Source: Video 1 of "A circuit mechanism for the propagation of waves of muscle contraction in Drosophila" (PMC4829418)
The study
The authors study how nerve-cord circuits coordinate crawling in Drosophila larvae, using calcium imaging, electron-microscopy wiring maps, electrophysiology and manipulation of neuron activity. One focus is the GDLs (GABAergic dorsolateral neurons), a pair of local interneurons in each abdominal segment of the ventral nerve cord.

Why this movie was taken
To record GDL activity in third-instar larvae. GDL-GAL4 drives the calcium sensor GCaMP6m (brighter when calcium rises; shown in greyscale); this driver also labels a few cells in the brain and subesophageal zone. A title card opens the movie and names an isolated CNS preparation at double speed (high magnification; spinning-disk confocal, acquired at 20 frames/s). The caption also lists a semi-intact preparation, a pinned, opened larva with body wall and nerve cord kept (low magnification, acquired at 30 frames/s), in which muscle movement is visible by autofluorescence; the last frame is probably from this part. Playback is double or quad speed. No clock or scale bar is seen in the two frames checked.

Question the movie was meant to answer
When and where does calcium change in GDLs, and how does this relate to body-wall muscle movement where muscles are present?

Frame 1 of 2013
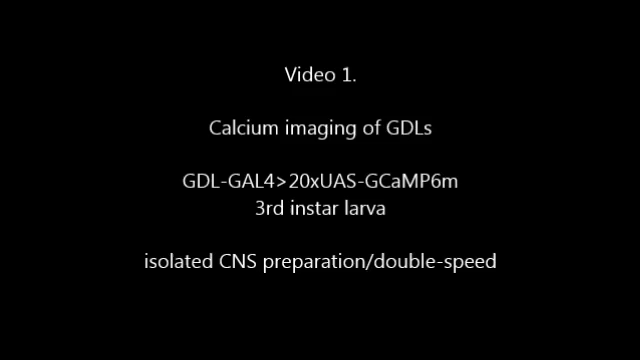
A crawling Drosophila larva moves by passing a wave of muscle contraction from one body segment to the next, driven by motor neurons in the ventral nerve cord, whose repeated segmental circuits must fire in sequence. Each abdominal segment holds a left-right pair of GDLs, local interneurons that release GABA, normally an inhibitory transmitter in the adult and larval fly CNS. Inhibitory cells placed in every segment could time the wave, for instance by holding a neighbouring segment off until its turn, though that is a hypothesis at this point.

GDL-GAL4 drives GCaMP6m in these cells, so a brighter signal will report rising calcium, an indirect and somewhat slowed readout of their electrical activity. In the isolated CNS, cut off from muscles and sensory feedback, any ordered activation along the cord would have to be generated centrally; the isolated larval cord is known from other work to produce such fictive crawling patterns. The semi-intact preparation would then let GDL activity be compared with real contractions.

This frame is only a title card naming the isolated third-instar CNS at double speed. No neuron is visible, so the GDLs' resting calcium and activity state cannot yet be judged.

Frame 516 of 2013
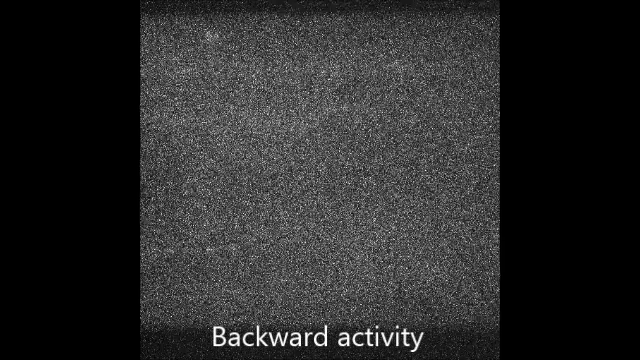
GDLs in the isolated cord take part in a rhythm of travelling waves, so central circuits can recruit them segment by segment without muscles or sensory feedback. Seven times in this interval GCaMP6m peaks run from one end of the visible cord to the other, always the same way, with neighbouring segments peaking about 4 frames apart and successive waves about 50 to 90 frames apart. The sequence is labelled forward activity, so the starting end should be the rear. Left and right GDLs of a segment peak together to within a sampled frame or two, as expected of paired local interneurons in symmetric crawling.

The rearmost GDLs behave differently from those further forward. Before most waves, two or three of these segments rise together and stay bright for about 20 to 40 frames, more strongly on one edge. They then drop as the wave moves off toward the front, where each cell gives only a brief pulse. In other recordings rear segments also become active together at the start of forward waves (PMC4637366), so this plateau is probably the network gathering drive before it releases a wave. The recording has now switched to backward activity, and the GDLs look near baseline; the overall brightening is contrast scaling, not a cord-wide calcium rise.

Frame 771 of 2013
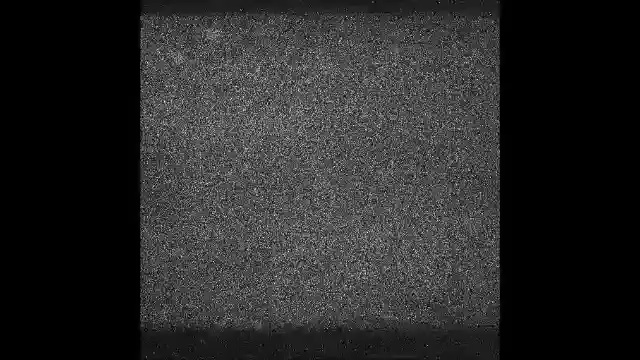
GDLs now fire in a wave that runs the opposite way along the cord, so the same inhibitory neurons serve both directions of crawling. Under the backward label, the cluster nearest one end brightens first, and the next four along that edge follow in turn between about frames 565 and 610, the fifth only faintly. The first cell is already dark while the last are still bright. This end is where the forward waves finished, which fits the head-to-tail order the label implies. The wave takes about twice as long per segment as the forward ones, provided both clips play at the stated double speed. The opposite edge shows only a hazy glow, but it travels the same way at the same time, so out-of-focus partners are probably recruited too.

Around frames 701 to 721 the first cluster brightens again, together with a beaded process on the opposite side, but nothing follows in the other segments; a fainter version occurs just before the wave. Front-end activity can evidently occur without launching a full wave, as motor activity does in other isolated cords (PMC4637366). One faint spot just outside the row persists throughout. It is probably a cell with higher resting signal, and any rise with the wave is too small to be sure of.

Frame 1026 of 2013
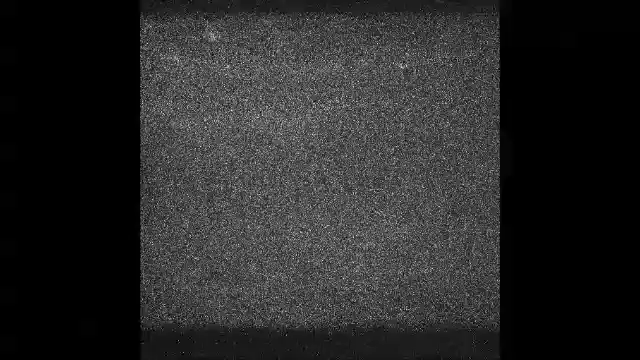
GDLs fire one partial burst and otherwise stay quiet, so only part of the cord is recruited between full waves. Around frames 861 to 889, about three neighbouring clusters toward the end where backward waves finish, presumably the rear, brighten almost together. The next cluster toward the front barely responds, and the frontmost does not. A weak haze rises at the matching level of the opposite edge. The burst carries no label and does not travel through the visible segments. It resembles the rear group that came on together before forward waves, so it may be a wave that started but failed to propagate. In other isolated cords, rear segments are active together without a following wave about a quarter of the time (PMC4637366).

A thin streak between the row and the midline brightens for several frames soon after this burst ends, and it was already faintly visible after the previous wave. It is a real process rather than noise, probably a neurite of a GDL or of another cell labelled by the driver, and it is active out of step with the clusters. The frontmost cluster later shows weak, slow brightening, and the persistently faint cell does not change clearly.

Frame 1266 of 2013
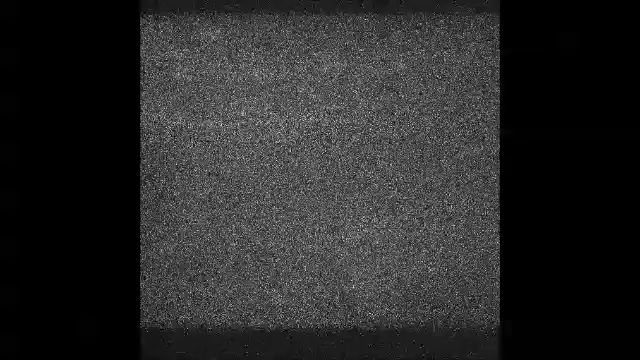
GDLs fire in a second full backward wave, repeating the order of the first, so the isolated cord can generate this direction more than once. From about frame 1073 the cluster at the front end brightens, and the next three along the same edge follow, with a faint fifth at the far end, until the last fades near 1120. For a short time at least four segments are bright together, because each cell stays active, or its slow GCaMP6m signal lingers, for longer than the wave takes to reach the next segment. Their fading in turn makes the head-to-tail order clear. A diffuse glow again rises along the opposite edge during the wave, which fits left and right partners being recruited together with one side out of focus.

The thin process near the midline brightens again around frames 1129 to 1149, just after the wave has passed. That repeats its earlier timing, and suggests a neurite that is active in the pause after GDL bursts. Later, around 1229 to 1249, the frontmost cluster and the beaded process on the opposite side light briefly without launching a wave, as they did before. The persistently faint cell shows no clear rise and is slowly fading. The cord ends quiet.

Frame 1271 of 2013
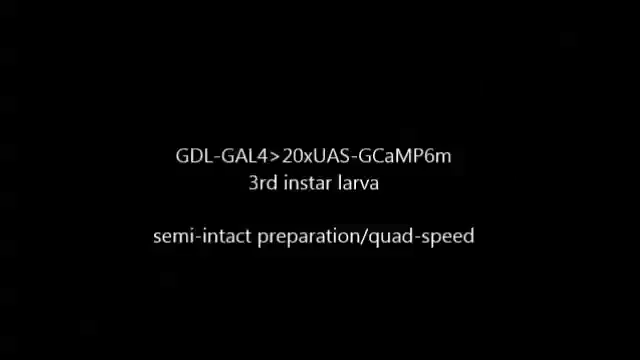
GDLs in the isolated cord show no further burst before that recording ends, so the last thing it tells us is that they rest at low calcium between waves. The title card now announces the semi-intact third-instar preparation at quad speed, with the same GDL-GAL4 driver and GCaMP6m; no cell or muscle is visible yet.

The biological question changes with the preparation. In the opened larva the nerve cord stays connected to the body wall, so motor neurons can drive real contractions and sensory neurons that detect them can feed back onto the central circuit. In other work, removing this feedback slows larval waves, so GDL waves here may run faster than in the isolated cord, although the different playback speeds must be allowed for. Moving muscle should also give wave direction independently of a label, and show whether GDLs fire ahead of, with or behind their segment's contraction.

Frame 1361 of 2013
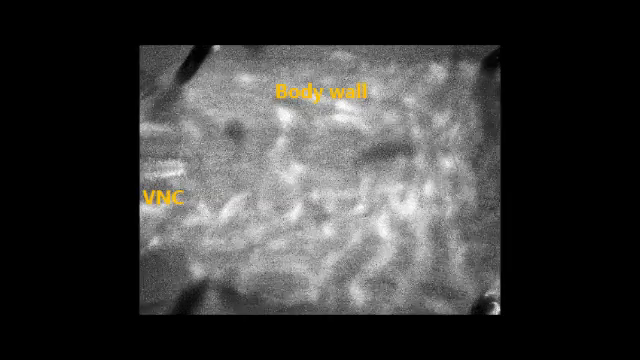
The opened larva is now in view with its nerve cord and body wall together, so GDL activity and muscle movement can be compared in the same animal. The bright patches and curved bands across the body wall are probably mostly autofluorescent muscle and folded tissue. They should not be read as calcium, because the GDL driver is meant to put GCaMP6m in neurons; contraction will instead appear as tissue shortening and shifting.

A bright, blunt-ended bar next to the VNC label is probably the cord's rear tip, since the larval cord ends well short of the tail. If so, the body wall beyond it leads toward the tail, and a forward wave should travel from there toward the cord. The bar could include GDL signal, but single cells are not resolved at this magnification. With one moment of tissue sampled, neither a calcium rise nor a contraction can be identified yet.

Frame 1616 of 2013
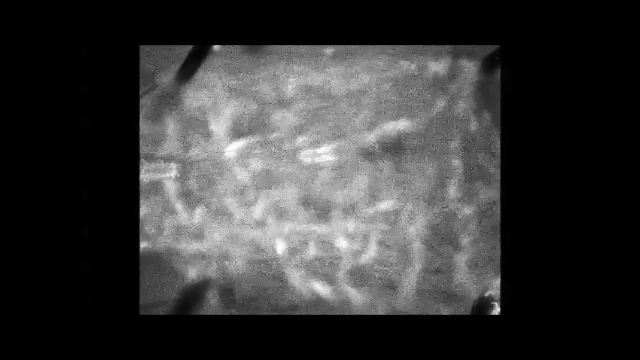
Motor circuits drive repeated forward waves in the opened larva: muscle contraction passes from the tail toward the cord, provided the bar is the cord's rear tip. One wave is already under way at the start, and two more follow. In each, crowded cross-bands form near the tail pins and then in successive segments closer to the cord, while the segments behind lengthen again. A wave takes about 40 frames to cross the visible body wall, and the waves come about 85 to 90 frames apart. The brightening is probably muscle and cuticle thickening and folding as segments shorten. As each new wave starts, the whole wall and the cord tip are drawn tailward, and they spring back as it nears the cord; the newest tailward pull has just begun.

The cord now resolves into two parallel rows of spots, left and right GDL cell bodies or processes. Their GCaMP6m signal also moves as a wave: it is strongest at the tip while the tail segments contract, then shifts headward along both rows as the contraction advances. This fits GDLs being recruited from rear to front in step with the muscle. Tissue bunching close to the cord adds brightness near the headward end, so the shift is most secure toward the tip.

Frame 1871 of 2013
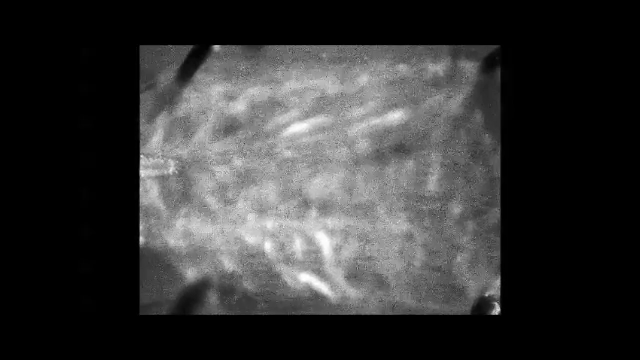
Motor circuits keep up a steady forward rhythm: three more contraction waves pass from the tail toward the cord, each crossing the visible wall in about 40 frames and starting roughly 90 frames after the last. Every wave begins with shortening near the tail pins, which draws the whole wall and the cord tip tailward. The contracted zone then moves headward as the tailmost segments lengthen, and the tip recoils once the wave is close to it. Segments are coupled mechanically, so the cord is probably tugged through its nerves as well as issuing the commands.

GDL calcium appears to travel with each wave. In both rows the tip brightens while the tail segments contract, and the bright zone then moves headward along the cord over about 35 to 40 frames, close to the time the contraction takes to cross the wall. Body-wall tissue beside the cord does not show this progression, and it persists when the tip's own movement is followed, so movement alone is an unlikely cause. The most headward part also brightens as muscle bunches next to it, so focus or scattered light may add to the signal there. Individual spots cannot be matched to body segments, so whether GDLs lead or follow their own muscles is not resolved.

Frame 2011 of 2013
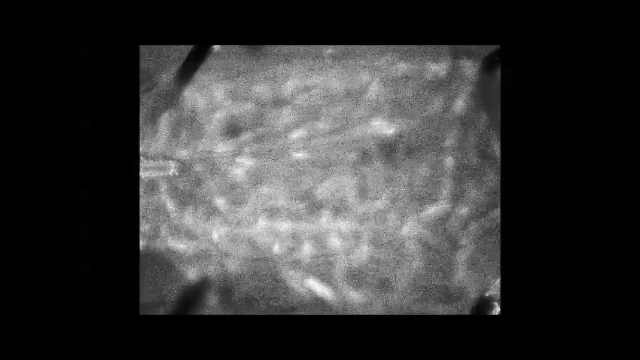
Motor circuits pause and then drive one more forward wave, so the rhythm is not strictly regular. The wall stays relaxed until about frame 1915, the longest rest in the semi-intact recording, and the wave follows the previous one by nearly 130 frames instead of about 90. Cross-bands then form near the tail pins, and the contraction passes headward to the cord in about 40 frames, as before. The rest changes while the travel time does not, which suggests that starting a wave and propagating it are separately controlled. In the last frames the wall is being drawn tailward again, so another wave is beginning.

The cord tip is pulled tailward while the rear segments shorten, then recoils. GDL signal repeats its pattern: both rows are dim headward during the long rest, the tip brightens as the tail contracts, and the brightness then moves headward with the muscle wave. The link to contraction is strengthened because the signal waited out the longer pause and returned with the muscle. Whether each GDL leads or follows its own segment still cannot be judged.

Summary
Repeated segmental circuits in the nerve cord drive the crawling wave, and each abdominal segment adds a pair of GABA-releasing GDLs. In the isolated cord, GDLs fired in travelling waves, so central circuits can recruit them in order without muscle or sensory feedback. In the forward recording (frames 93 to 516), seven waves ran the same way along the cord, with left and right cells together. Before most of them the rearmost cells held a plateau of calcium. In the backward recording (517 to 1270), two waves ran the opposite way (about 565 to 610 and 1073 to 1120). A burst limited to the rear (around 877) and brief activity at the front (around 710 and 1240) did not travel.

In the opened larva (from frame 1361), motor circuits drove seven contraction waves from the tail toward the cord, each crossing the visible wall in about 40 frames, with an eighth starting at the end. The GDL rows brightened tip first and then headward with these waves. GDLs may time such waves by inhibiting partners segment by segment, but no inhibition was measured here.

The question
The movie answers most of it. GDL calcium rises briefly in each segment as a wave passes, in segmental order, toward one end in the forward recording and toward the other in the backward recording. The labels supply which end is the head; the opposite directions are seen directly. The rearmost cells differ, staying bright for about 20 to 40 frames before a forward wave leaves them.

In the semi-intact larva, GDL signal moved from the cord tip headward at about the pace of the muscle wave (frames 1361 to 2011), while tissue beside the cord did not show this progression. That supports GDLs being active in step with the travelling contraction. Bunching muscle may add light at the headward end, and cells cannot be matched to segments, so whether GDLs lead or follow their own muscles is unresolved.

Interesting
1. The rearmost GDLs came on together and waited before each forward wave, and once a rear group fired without a wave following (around frame 877). Rear segments may gather drive until a threshold releases the wave, as joint rear activity with and without a following wave in other isolated cords also suggests (PMC4637366). Confidence is moderate. Silencing or prolonging rear GDL activity while imaging motor neurons would test whether they gate the start.

2. A thin process near the midline brightened after GDL bursts rather than with them (around frames 895 and 1140). It could belong to another neuron labelled by the driver or to a GDL branch with its own timing. The signal is fairly certain, its identity unknown. Single-cell labelling with imaging would identify it.

3. Waves in the opened larva took nearly the same time to travel although the gap before the last one was longer (about 130 frames against 90). Starting and propagating a wave may be controlled separately. Confidence is low to moderate from seven waves in one animal. Varying wave rate in many larvae while measuring travel time would test it.

